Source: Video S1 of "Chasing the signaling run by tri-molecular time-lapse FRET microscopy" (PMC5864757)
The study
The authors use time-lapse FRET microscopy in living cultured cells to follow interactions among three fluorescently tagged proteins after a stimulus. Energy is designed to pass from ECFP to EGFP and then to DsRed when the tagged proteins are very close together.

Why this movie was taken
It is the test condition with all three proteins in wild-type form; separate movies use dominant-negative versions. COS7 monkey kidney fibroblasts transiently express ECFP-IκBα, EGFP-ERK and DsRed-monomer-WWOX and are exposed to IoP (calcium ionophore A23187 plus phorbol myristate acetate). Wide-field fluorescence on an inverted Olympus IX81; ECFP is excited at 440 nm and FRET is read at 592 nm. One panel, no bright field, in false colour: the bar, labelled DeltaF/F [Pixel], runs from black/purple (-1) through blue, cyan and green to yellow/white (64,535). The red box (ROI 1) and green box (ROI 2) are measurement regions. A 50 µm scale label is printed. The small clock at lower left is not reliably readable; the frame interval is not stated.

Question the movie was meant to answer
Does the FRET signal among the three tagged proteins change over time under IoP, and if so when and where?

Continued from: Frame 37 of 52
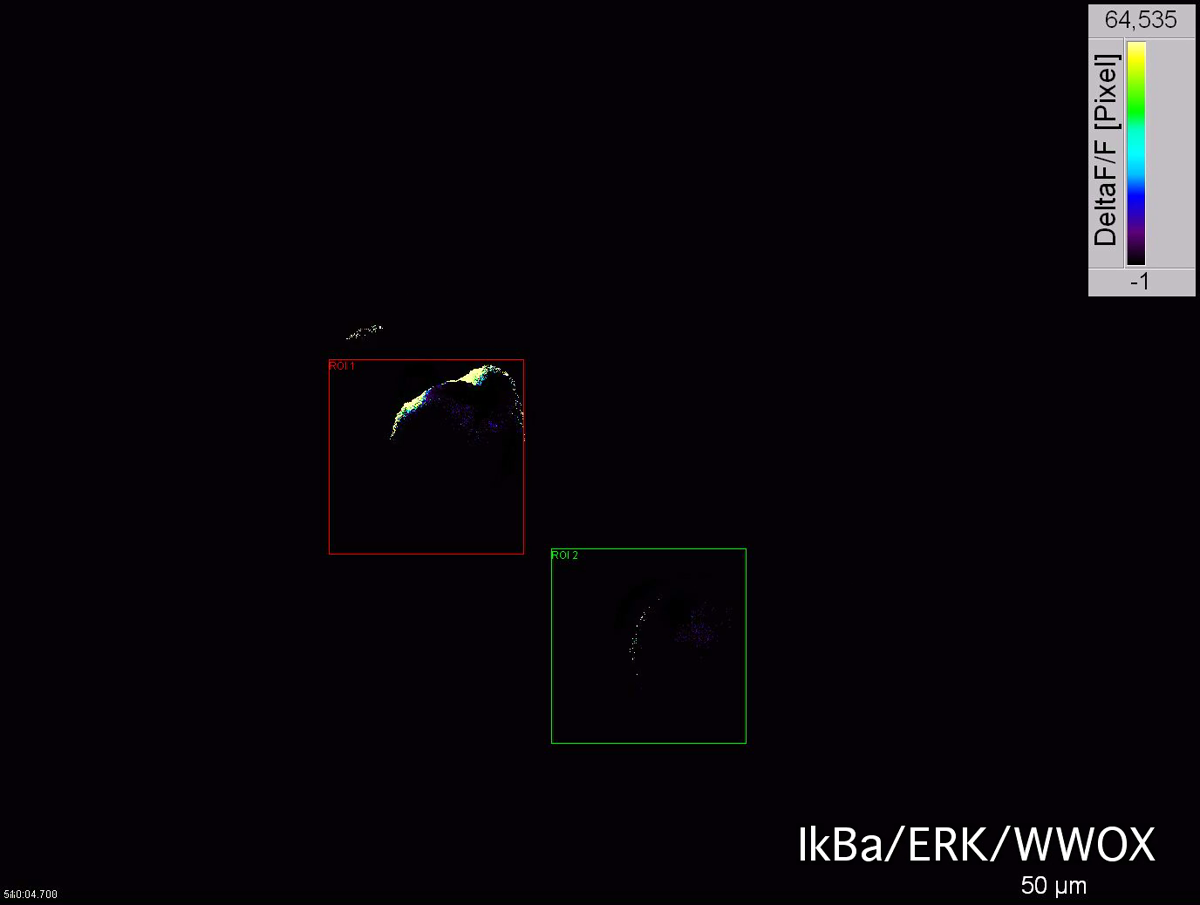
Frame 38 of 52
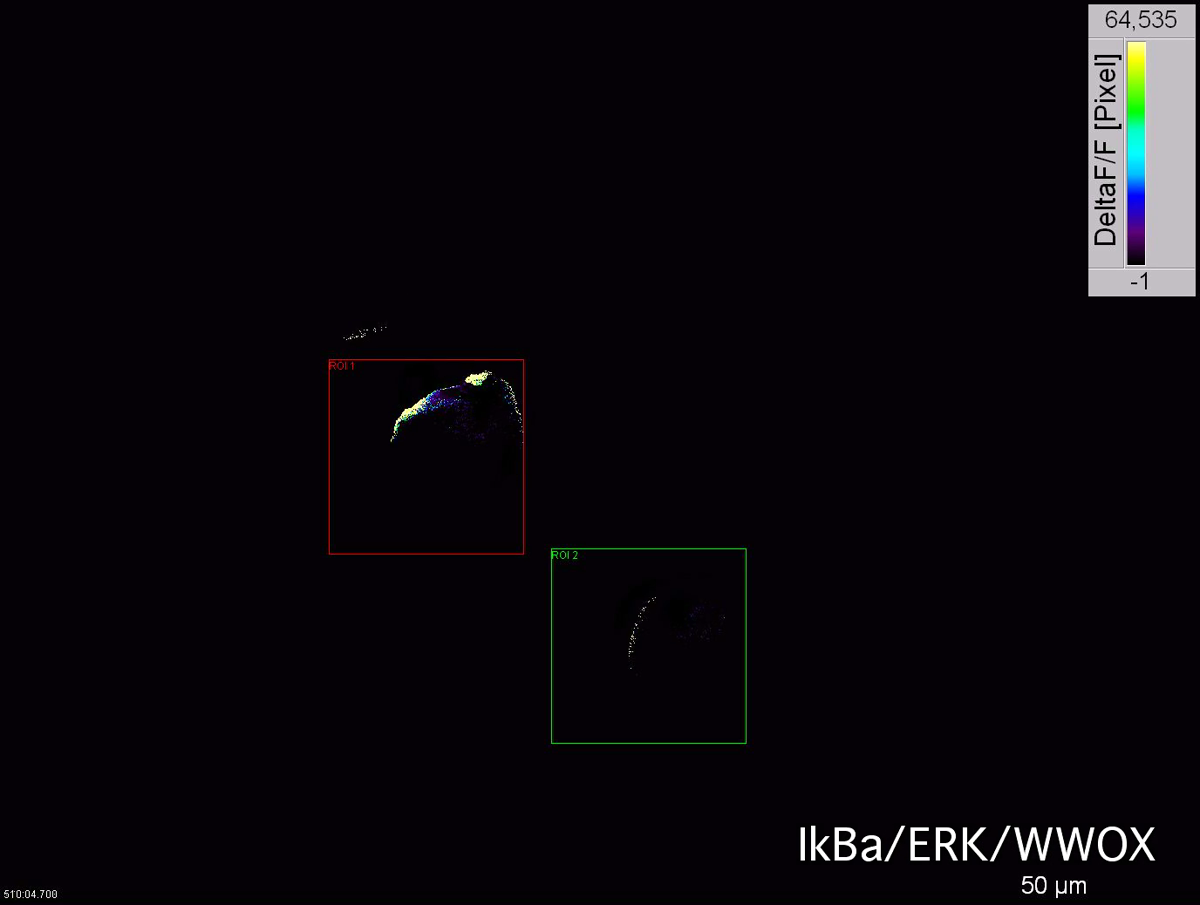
The ROI 1 fibroblast keeps drawing its dome inward and shifts its FRET readout from the dome toward the upper band. The patch beside the dome shrinks to an isolated near-maximal clump, while low-to-mid values spread inward from the upper band into cytoplasm that was dark one frame ago. The far side of the interior loses its brighter cluster at the same time, so this is a redistribution rather than a general rise. Contraction probably piles cytoplasm behind the withdrawing border, although IκBα, ERK and WWOX may also be associating there. One step cannot separate the two.

The patch has now lost its graded inner edge as well, so withdrawal of its outer side, my last explanation, cannot account for all of the loss; thinning or fewer complexes could contribute.

ROI 2 does the opposite of this inward spread: its arc fills in as its central patch fades further. The third cell's border thins. The cells therefore show no shared, sustained interior response.

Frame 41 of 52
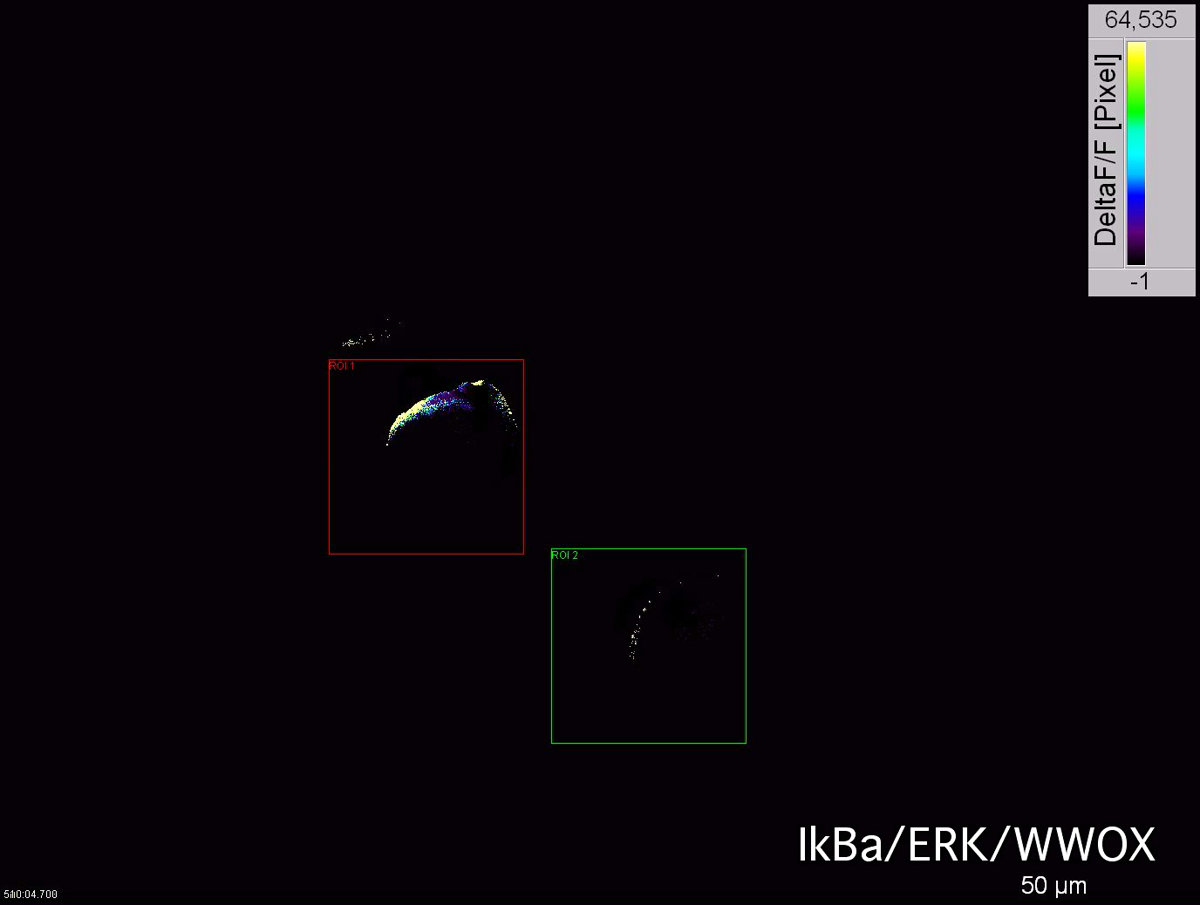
The ROI 1 fibroblast goes on shifting its FRET readout out of the dome and into the upper band. The band's near-maximal zone thickens inward step by step, and a low-to-mid inner layer now reaches the edge of the dome's dark core. Meanwhile the patch at the apex shrinks to a small clump as the dome sinks, and the central speckle fades early.

The right-hand border moves inward while the band's far end edges outward, and the ROI 2 arc does not follow, so the cell body is probably being pushed toward the band by uneven contraction. My last note placed the band behind a withdrawing border; its far end is in fact advancing, so incoming cytoplasm over dim baseline pixels is a better explanation there. The steadily growing inner layer is harder to attribute to the edge alone, and some association of IκBα, ERK and WWOX remains possible.

ROI 2's central patch only flickers, so the sustained gain is confined to ROI 1.

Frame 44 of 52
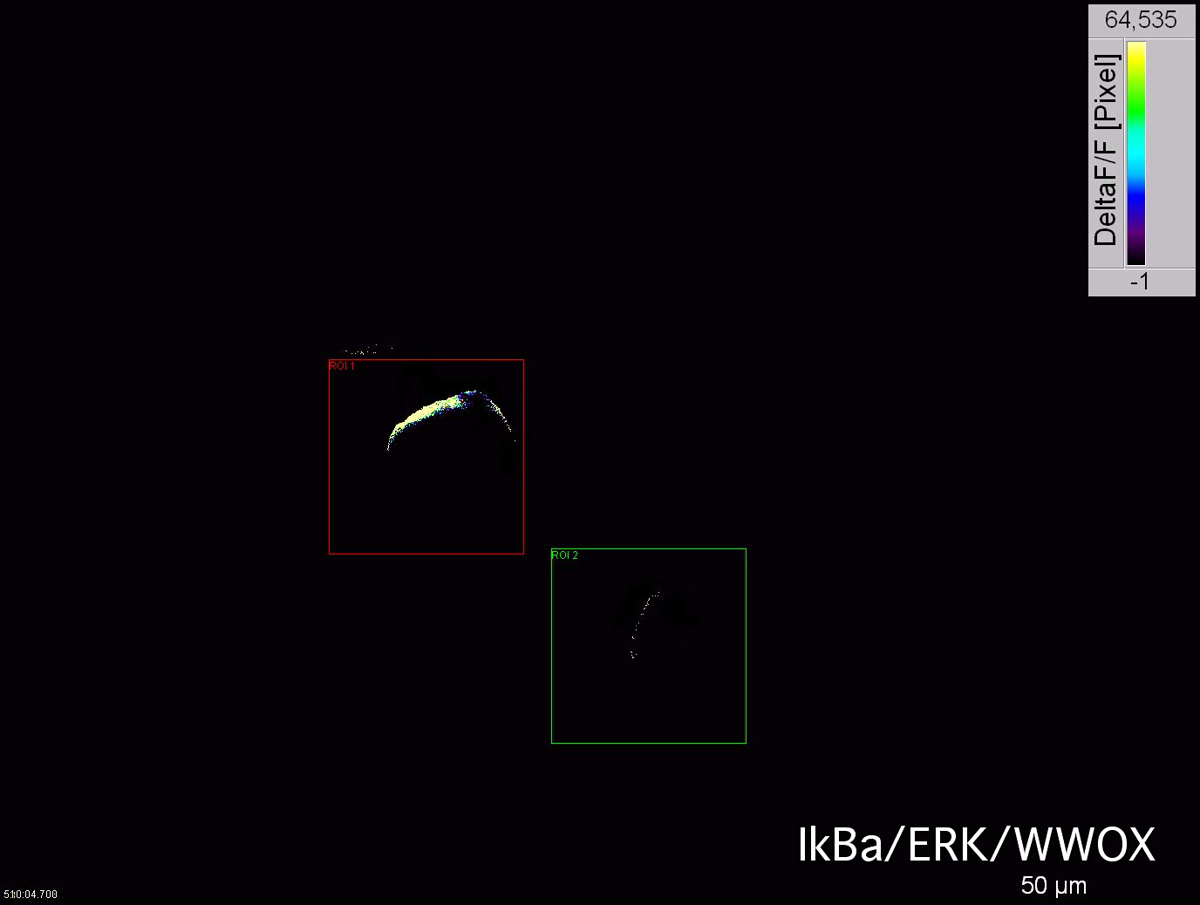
The ROI 1 fibroblast concentrates its FRET readout into a compact band while its margin withdraws. The dome loses its near-maximal apical clump within one step. The band's middle then climbs from low-to-mid to near-maximal values, carrying the strong zone almost to the flattened apex. The inner layer narrows rather than growing further, so I gave it too much weight as evidence for deeper association of IκBα, ERK and WWOX.

The band's outer border now moves inward, as do the apex and right-hand border, so cytoplasm advancing over dim baseline pixels no longer explains the gain. Contraction probably packs tagged proteins behind the retracting edge, although more three-way complexes there would look the same.

The third cell's border moves the same way, so drift may contribute. ROI 2's arc barely shifts, but it runs nearly parallel to this motion and tests drift poorly. ROI 2's central patch vanishes as its arc thins, so the strong gain stays in ROI 1.

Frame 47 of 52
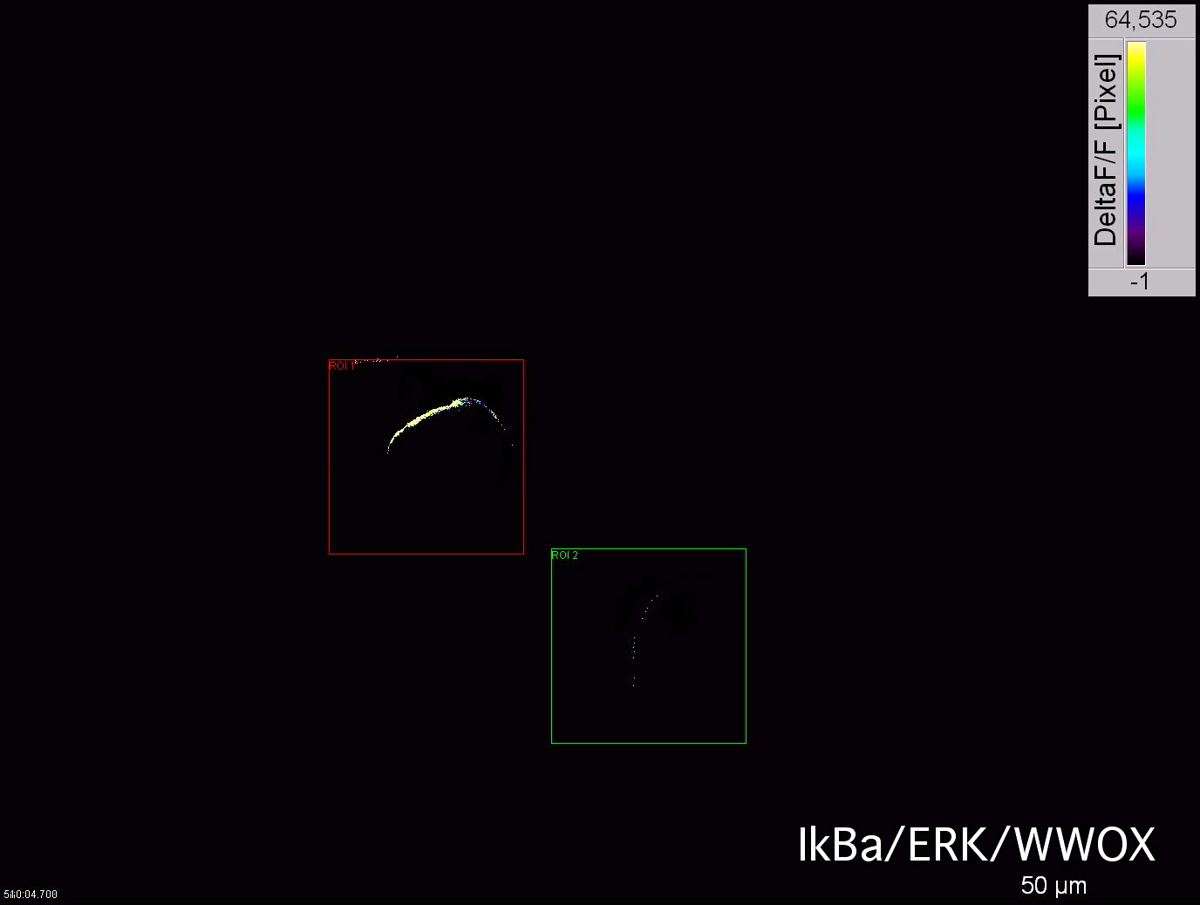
The ROI 1 fibroblast draws its margin further inward and loses most of its strong FRET band, abruptly at the end. The inner layer first broadens as near-maximal values near the apex give way to low-to-mid ones, so the strong zone's recent spread there was unstable. The band then narrows and collapses to a thin near-maximal line with a small knot by the flattened apex.

Most of the width is lost from the outer side, while the inner edge does not advance. Packing of proteins behind a retracting edge, my last explanation, should have kept the band broad, so it now looks weaker. The cell is more likely vacating pixels that were dim at baseline. Loss of the inner layer could also reflect fewer IκBα–ERK–WWOX complexes.

The third cell's border moves the same way by a similar distance, so drift could account for much of this. ROI 2's arc briefly lengthens, then becomes sparse, and the interiors are nearly dark, with no sustained deep response.

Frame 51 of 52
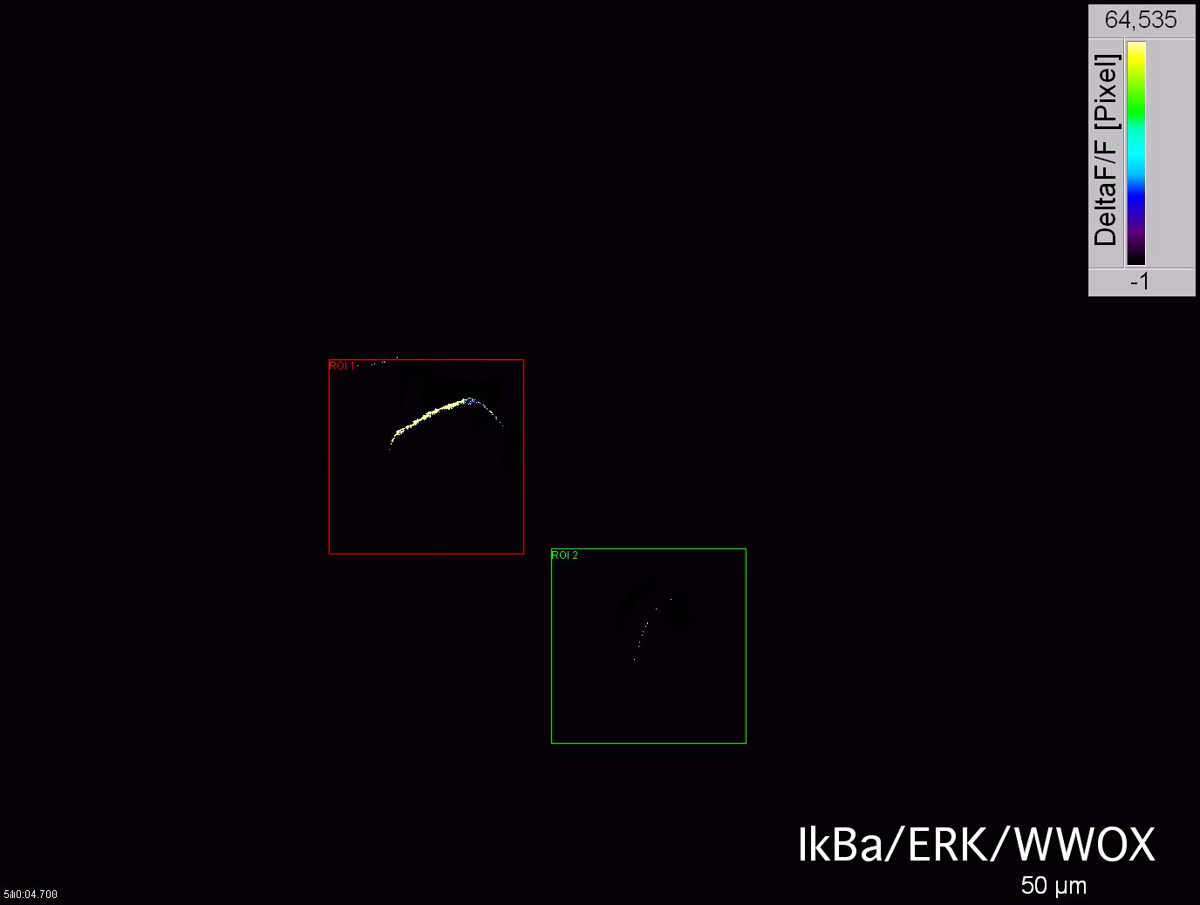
The ROI 1 fibroblast briefly rebuilds its marginal FRET band and then loses the gain in one step, while its border nearly stops retracting. The band thickens, with low-to-mid values inside it near the apex, then thins to a ragged but still near-maximal strip. The collapse in my last note was therefore partly reversible fluctuation and is weak evidence for IκBα–ERK–WWOX complexes separating. ROI 2's arc and the right-hand border of the ROI 1 cell also become sparser in the final step, so a shared focus or intensity change remains plausible.

The third cell's border tilts toward the ROI 1 cell, whose apex and band barely follow; this makes rigid drift less likely than I suggested, at least here. Separate small edge movements probably continue.

The interiors stay nearly dark. In these cells the readout thus varies mainly at margins, and the earlier interior rise in ROI 1 has not lasted. Peripheral assembly of the three proteins is possible, but the map cannot separate it from edge movement.

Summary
In these COS7 fibroblasts, IκBα restrains NF-κB, ERK carries the Raf-MEK signal and WWOX binds partners through its WW domains. IoP raises calcium and activates PKC, which could bring the three together. The overprinted clock advances about 10 minutes per frame, so the movie lasts about 8.5 hours.

In frames 1–3 (0–20 min) the cells stayed within about ΔF/F 2 of baseline, with some marginal signal already present. At frame 4 (30 min) their margins lit abruptly, probably because the opening frames that define the baseline had ended. The margins then fluctuated, with shared losses at frames 7 and 13 (1 and 2 h) that reversed. From frame 19 (3 h) the ROI 1 cell also gained weak interior signal, which peaked near frame 26 (4 h 10 min) and then dropped to a plateau, while its margin bulged into a dome. ROI 2 gained a faint interior patch that was largest at frame 35 (5 h 40 min) and gone by frame 42. From frame 37 (6 h) the dome sank and its strong patch dwindled, as the upper band gained signal until about frame 44. By frame 51 (8 h 20 min) ROI 1 kept a narrow, near-maximal border, ROI 2 a sparse arc, and both interiors were nearly dark.

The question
Partly. The readout changes over time: it varies at the margins from frame 4, broadens inward in ROI 1 from frames 19 to 31, and contracts to a margin by frames 47–51. The strongest signal stays at the ROI 1 border, and no clear nuclear response appears.

The movie does not establish that IκBα, ERK and WWOX assemble in response to IoP. The onset at frame 4 cannot be dated as a response, because values up to then are capped as an average of those frames would require, and the dominant-negative WWOX movie jumps at the same frame. The dominant-negative ERK movie is blank, but its scale has the same value at both ends, so it is a weak control. The time of addition is not marked, there are only two or three cells, and borders moving over dim baseline pixels can saturate ΔF/F. Interior signal is less exposed to edge movement, but it was weak, strongest in ROI 1 and sensitive to shared fluctuations.

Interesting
1. The ROI 1 cell raised a dome and withdrew it over about 4.5 hours (frames 17–44). That is far longer than an ordinary bleb, which usually lasts minutes, so slow protrusion, contraction or cell movement is more likely. Phorbol ester shrinks HeLa cells (PMC3978357), which could bear on the withdrawal. I am fairly sure the cell reshaped, but unsure why. Membrane and myosin markers, with blebbistatin or separate ionophore and phorbol ester, would test it.

2. The dome's dark core is probably lost baseline signal rather than a nucleus or an excluded compartment. It lies below its starting level, matches where the ROI 1 cell had signal in frames 1–3, and keeps its place as the dome moves. I am fairly confident of this. The transient interior signal around it (frames 19–41) might be cytoplasmic complexes, with low confidence. A nuclear dye, raw three-channel images and acceptor photobleaching would help.

3. The readout favours particular margins: ROI 2 lights mainly one curved edge, and ROI 1 ends with one strong border. This could mean polarised cortical assembly or directional cell movement. Dividing by weak signals is known to create false activity at cell edges in ratio imaging (PMC8418531). I favour movement and division by a dim baseline as large contributors, with moderate confidence. A volume marker and bleed-through-corrected FRET, tracked with the moving border, could separate them.

